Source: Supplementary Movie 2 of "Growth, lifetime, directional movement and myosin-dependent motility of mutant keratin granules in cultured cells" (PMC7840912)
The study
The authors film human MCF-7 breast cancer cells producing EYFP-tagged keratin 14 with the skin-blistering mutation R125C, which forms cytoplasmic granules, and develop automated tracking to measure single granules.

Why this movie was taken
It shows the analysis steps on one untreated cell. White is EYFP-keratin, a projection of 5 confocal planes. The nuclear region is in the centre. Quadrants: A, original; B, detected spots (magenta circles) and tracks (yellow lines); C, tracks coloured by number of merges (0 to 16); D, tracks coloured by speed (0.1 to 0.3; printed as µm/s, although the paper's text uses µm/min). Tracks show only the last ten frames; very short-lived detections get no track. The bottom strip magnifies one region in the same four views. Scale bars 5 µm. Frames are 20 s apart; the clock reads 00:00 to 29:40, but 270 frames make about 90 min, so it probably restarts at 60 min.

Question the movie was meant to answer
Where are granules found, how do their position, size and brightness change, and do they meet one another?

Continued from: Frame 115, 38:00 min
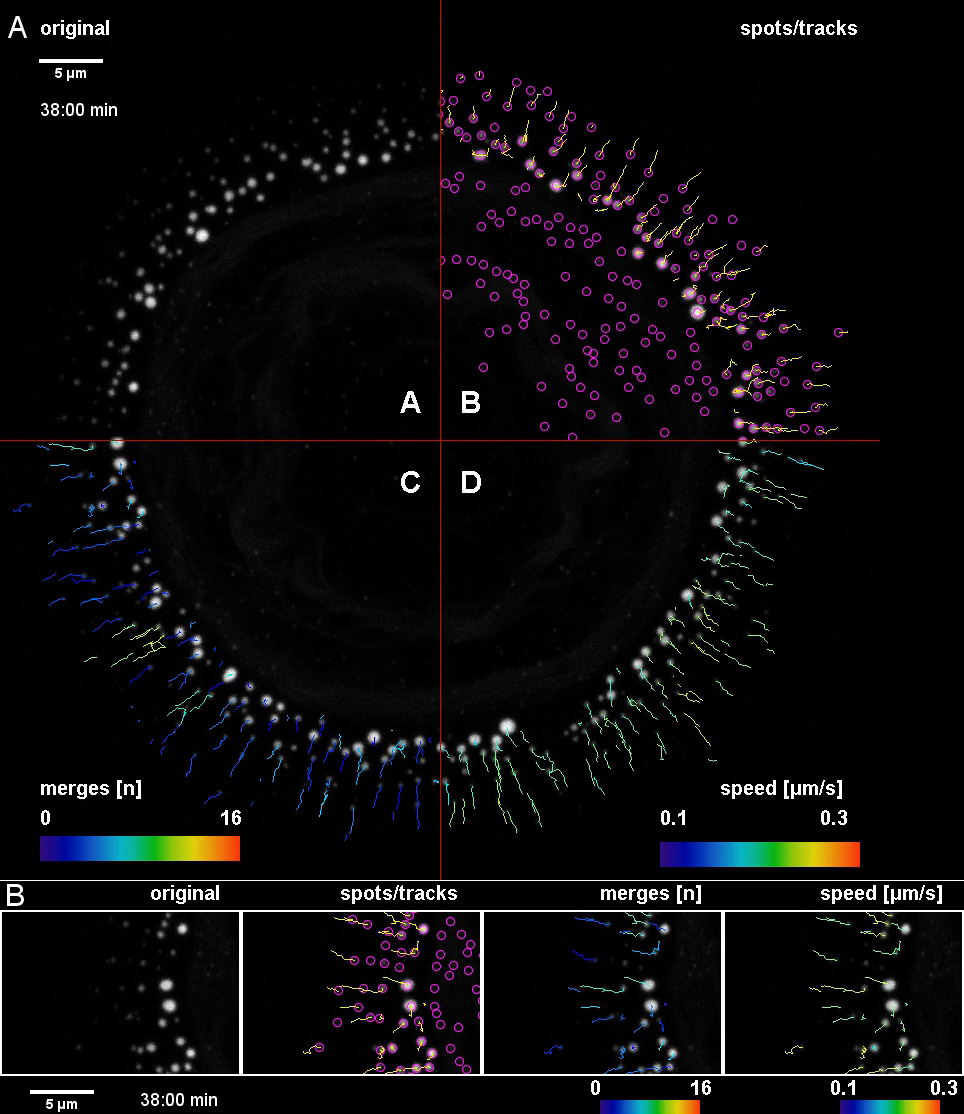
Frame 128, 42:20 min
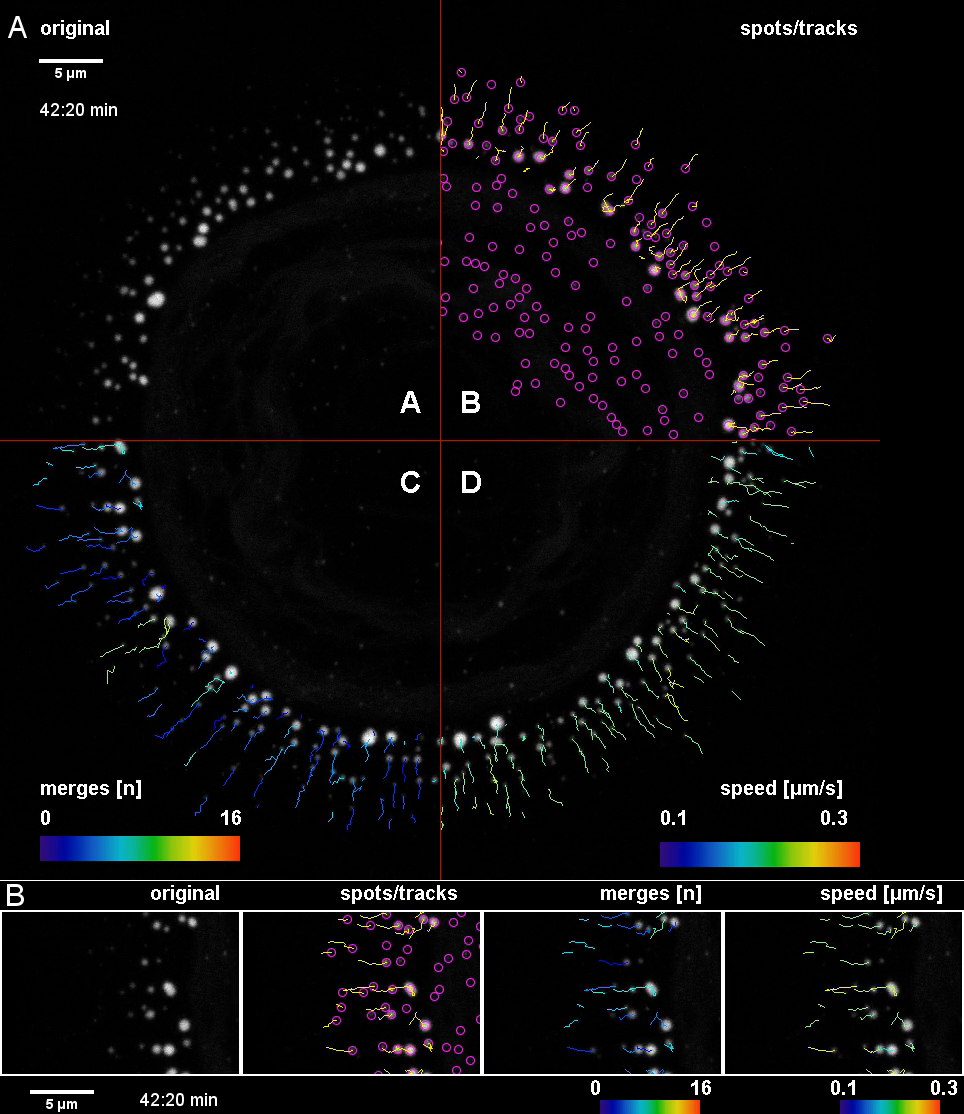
Being close neighbours does not commit granules to fuse; probably they have to be carried into actual contact. In the magnified region, the two large granules that lay side by side separate instead. One stays almost in place and dims, touching a smaller neighbour by 42 min. The other moves about 2 µm inward and sideways, takes in a small granule at about 39-40 min and begins to shrink only near the end.

Elsewhere fusion continues. In the unannotated quadrant, two touching granules become one larger body by about 41 min, still slightly elongated as if not yet fully rounded. In the spots/tracks quadrant, a close group at the ring likewise gives way to one bright granule.

The 34 min product there dims after moving only about 0.5 µm, so its bright phase also lasted some 7-8 min. A second bright granule in that quadrant fades almost in place as a neighbour arrives beside it, again favouring local disassembly. The durable granule in the speed quadrant shows one way to outlast the others: it joins a large neighbour at about 40 min and is one round body by 41 min. Inward supply continues at a similar pace, and the perinuclear bands do not visibly gain keratin.

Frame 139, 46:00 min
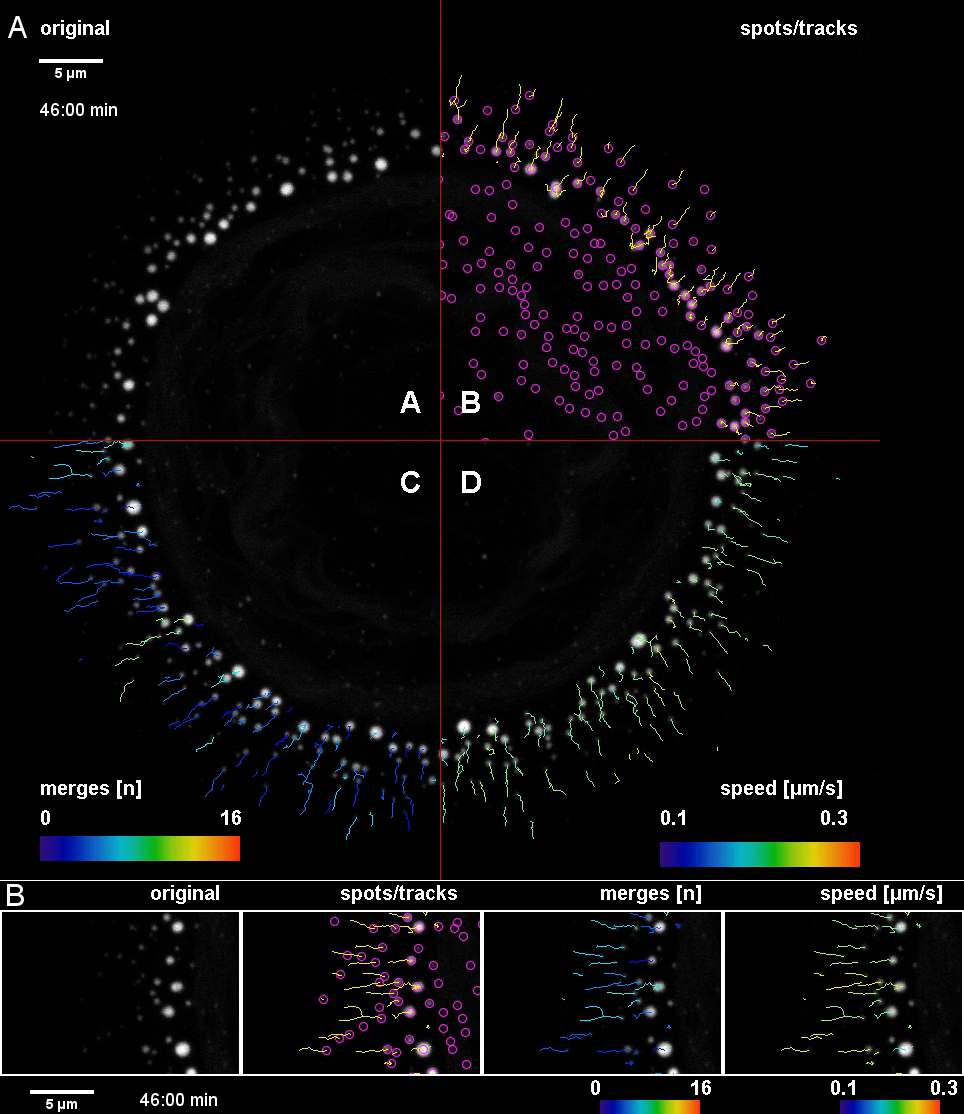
Ring granules keep assembling by contact and fusion, and the bright phase that follows is proving variable rather than a fixed 7-8 min. In the magnified region, two adjacent granules become one large body by about 44 min, which creeps inward by just over 0.5 µm and stays bright, while a bright neighbour dims almost in place. In the spots/tracks quadrant, a touching pair is a single, still elongated granule by 46 min.

The durable granule in the speed quadrant finally dims from about 43 min and is nearly gone by 45 min, after some 13 min of brightness prolonged by its fusion at 40 min. A neighbour just upstream is left in its place. The 41 min product in the unannotated quadrant is still bright near 45 min, then shrinks to an ordinary granule, giving it only about 5 min. A large granule in the spots/tracks quadrant fades almost in place within about 2-3 min, again favouring disassembly over inward transport.

Granules packed along that part of the ring now leave short, tangled tracks, unlike the straight outer ones. Directed transport probably gives way to local jostling there, promoting contact, although identity swaps by the tracker could add to this.

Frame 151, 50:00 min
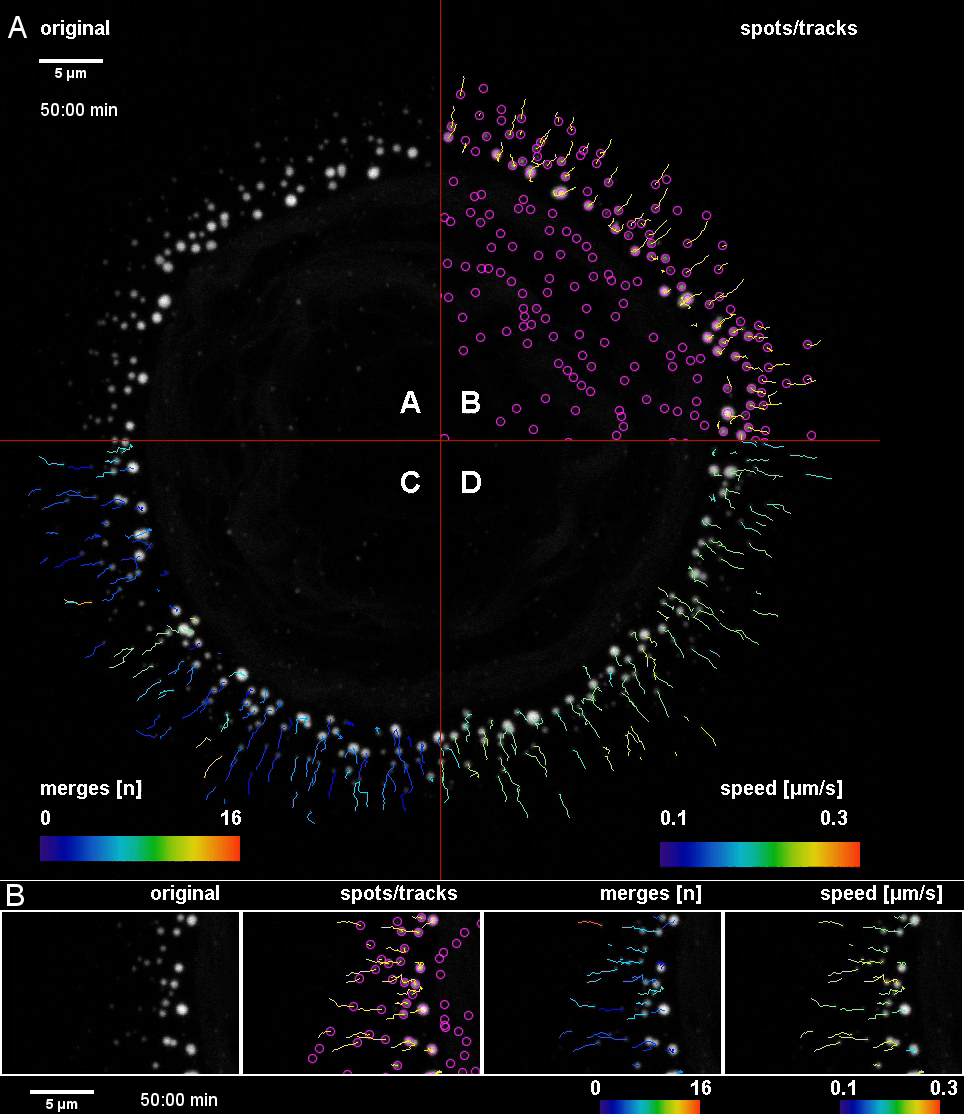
The ring has now replaced many of its largest members, and even fresh fusion products do not last. The two brightest granules in the speed quadrant, both built by fusion within the previous ten minutes or so, fade near where they sat. In the magnified region, the 44 min product shrinks to an ordinary granule after creeping inward by under 1 µm, a bright phase of about 5-6 min. Meanwhile a neighbour advances about 1 µm and brightens, by fusion or subunit addition.

Fusion can also be sequential. In the spots/tracks quadrant, the 46 min product takes in an adjacent granule at about 48-49 min, passing through an elongated stage. The tangled group farther along resolves into fewer granules, one large, with straighter tracks, as if crowding eased. In the unannotated quadrant, three close neighbours become one large granule and a smaller one.

Some dim outer granules carry high merge colours, supporting whole-track totals that include later encounters. Inward supply continues unchanged.

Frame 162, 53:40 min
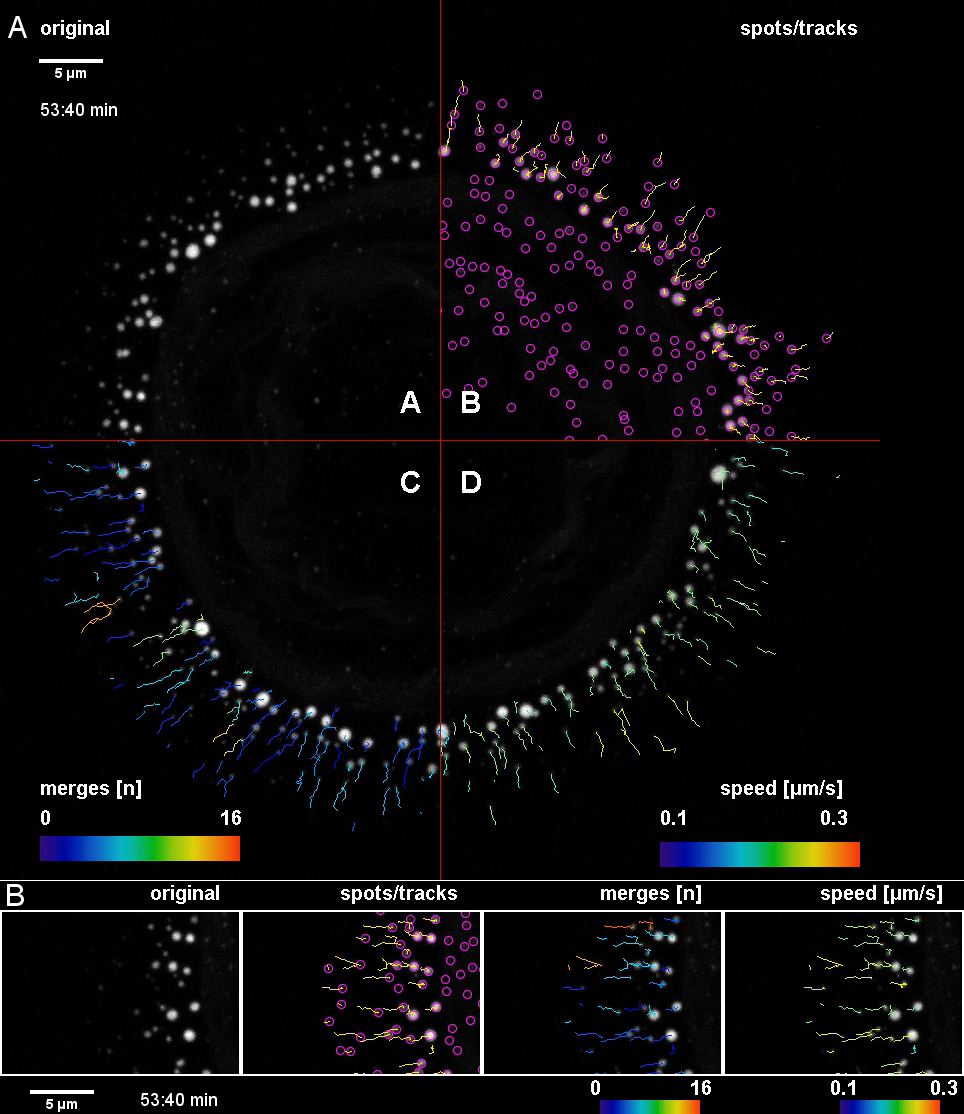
Fusion at the ring is now producing several of the largest granules, while their predecessors lose keratin nearby. The clearest case lies in the speed quadrant: two touching granules join through an elongated stage, are one body by about 52 min, and the product stays round and bright. In the merges quadrant, a tight group likewise gives way to one large granule over roughly the same minutes.

In the spots/tracks quadrant, one bright granule fades almost in place while close neighbours combine about 1.5 µm farther out, another case of upstream replacement. A second large granule there dims after moving only about 0.5 µm, favouring local disassembly, although exit from the imaged planes is not excluded.

Encounters also begin before the ring. In the magnified region, several pairs of smaller granules 1 µm or more outside it touch and become single, brighter granules between about 51 and 53 min, and much farther out the tracks of two very dim granules converge into one. Part of the growth on the way in is therefore fusion, although the faintest cases could be linking errors. Inward supply continues unchanged.

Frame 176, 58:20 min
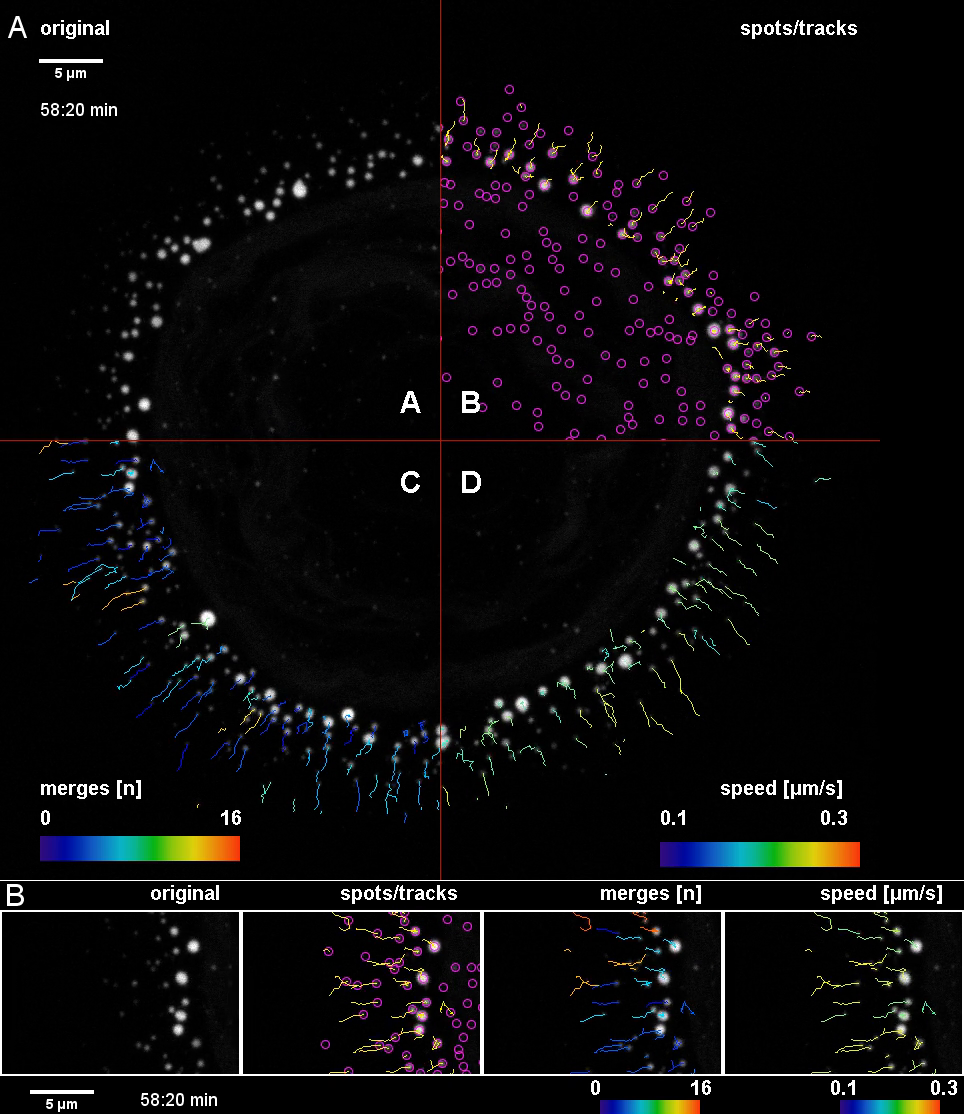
Granules at the ring keep pooling keratin by contact and then losing it on individual schedules. In the speed quadrant, the large granule that was probably the 52 min fusion product stays bright until about 56 min, then shrinks to an ordinary granule by 58 min after moving under 0.5 µm: a bright phase of about 5 min. Yet large granules in the spots/tracks and merges quadrants remain bright throughout, creeping inward by up to about 1 µm, so lifetimes still vary.

Replacement continues alongside. In the unannotated quadrant, a tight group of three becomes one large granule by about 57 min, probably by fusion. In the speed quadrant, a crowded group with tangled tracks yields another by about 58 min, supporting the idea that jostling promotes contact. In the magnified region, two pairs complete fusion: one touches at about 55:40 and is round within about a minute, and a second joins at about 57 min and rounds up by 58 min. The brightest earlier granule there has faded, while another close pair remains separate for now. Peripheral granules still stream inward unchanged.

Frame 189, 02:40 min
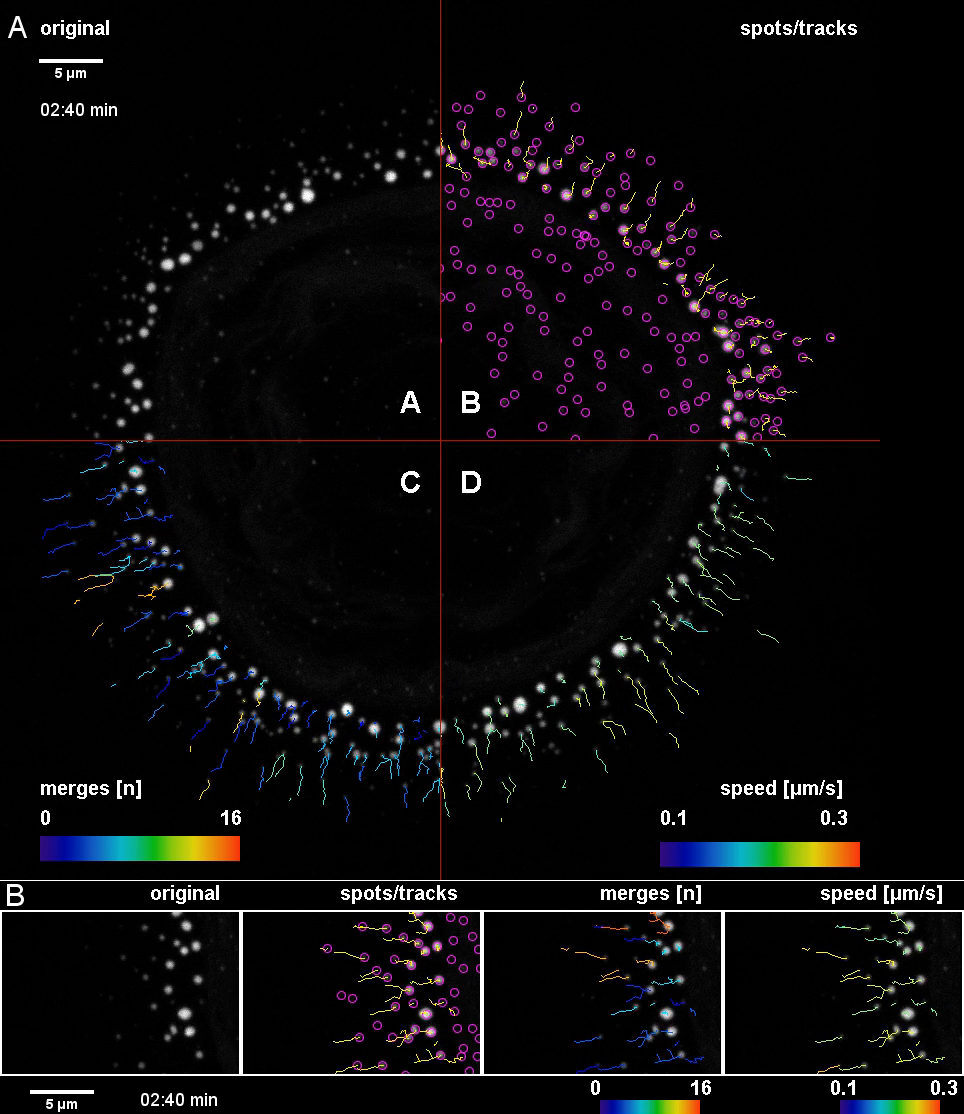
Ring granules are still losing keratin one by one while new arrivals take over just upstream; the clock has restarted, so about 62:40 has elapsed. In the spots/tracks quadrant, two of the brightest shrink over roughly 2-3 min almost where they sat, including a large one that had persisted. Its outer neighbours draw together as it goes, leaving a touching pair. In the merges quadrant, another large granule dims after moving about 0.5 µm, while a brighter body now lies about 1 µm farther out.

Contact still yields larger bodies: a touching pair at the bottom of the ring is now one round granule, probably by fusion, and two granules in the speed quadrant have just come into contact. Yet the close pair in the magnified region stays separate, although one member takes in a small granule on its other side at about 59:20.

Large granules in the unannotated and speed quadrants stay bright while creeping inward by up to 1 µm, so lifetimes remain granule-specific. Peripheral supply continues unchanged.

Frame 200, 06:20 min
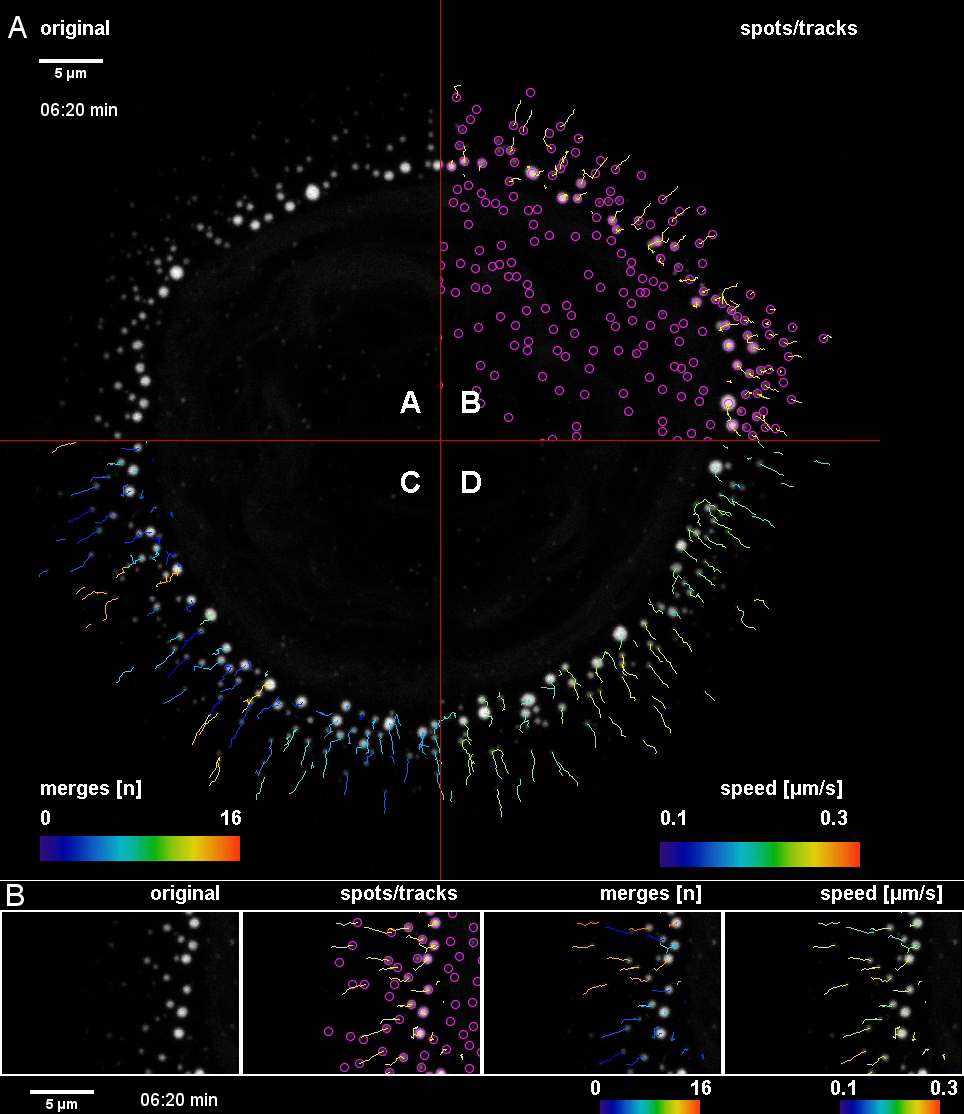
Contact at the ring is again turning pairs of granules into single bodies, but one touching pair loses a member instead. The pair that had just met in the speed quadrant rounds up into one granule by about 04:00, confirming that suspected fusion, then drifts roughly 1 µm sideways along the ring. In the spots/tracks quadrant, two neighbours pass through an elongated stage at 04:00-04:40 and are one large, round granule by about 05:00, still bright. This rounding within a minute or two suggests that granule material rearranges readily after contact.

The touching pair noted earlier in that quadrant stays separate: one member dims while the other persists, so contact alone does not guarantee fusion. In the magnified region, the largest granule shrinks to ordinary size almost where it sat, again favouring local disassembly, though exit from the imaged planes remains possible. The large speed-quadrant granule outlasts these losses while creeping inward by about 1 µm. Peripheral granules still stream inward at an unchanged pace.

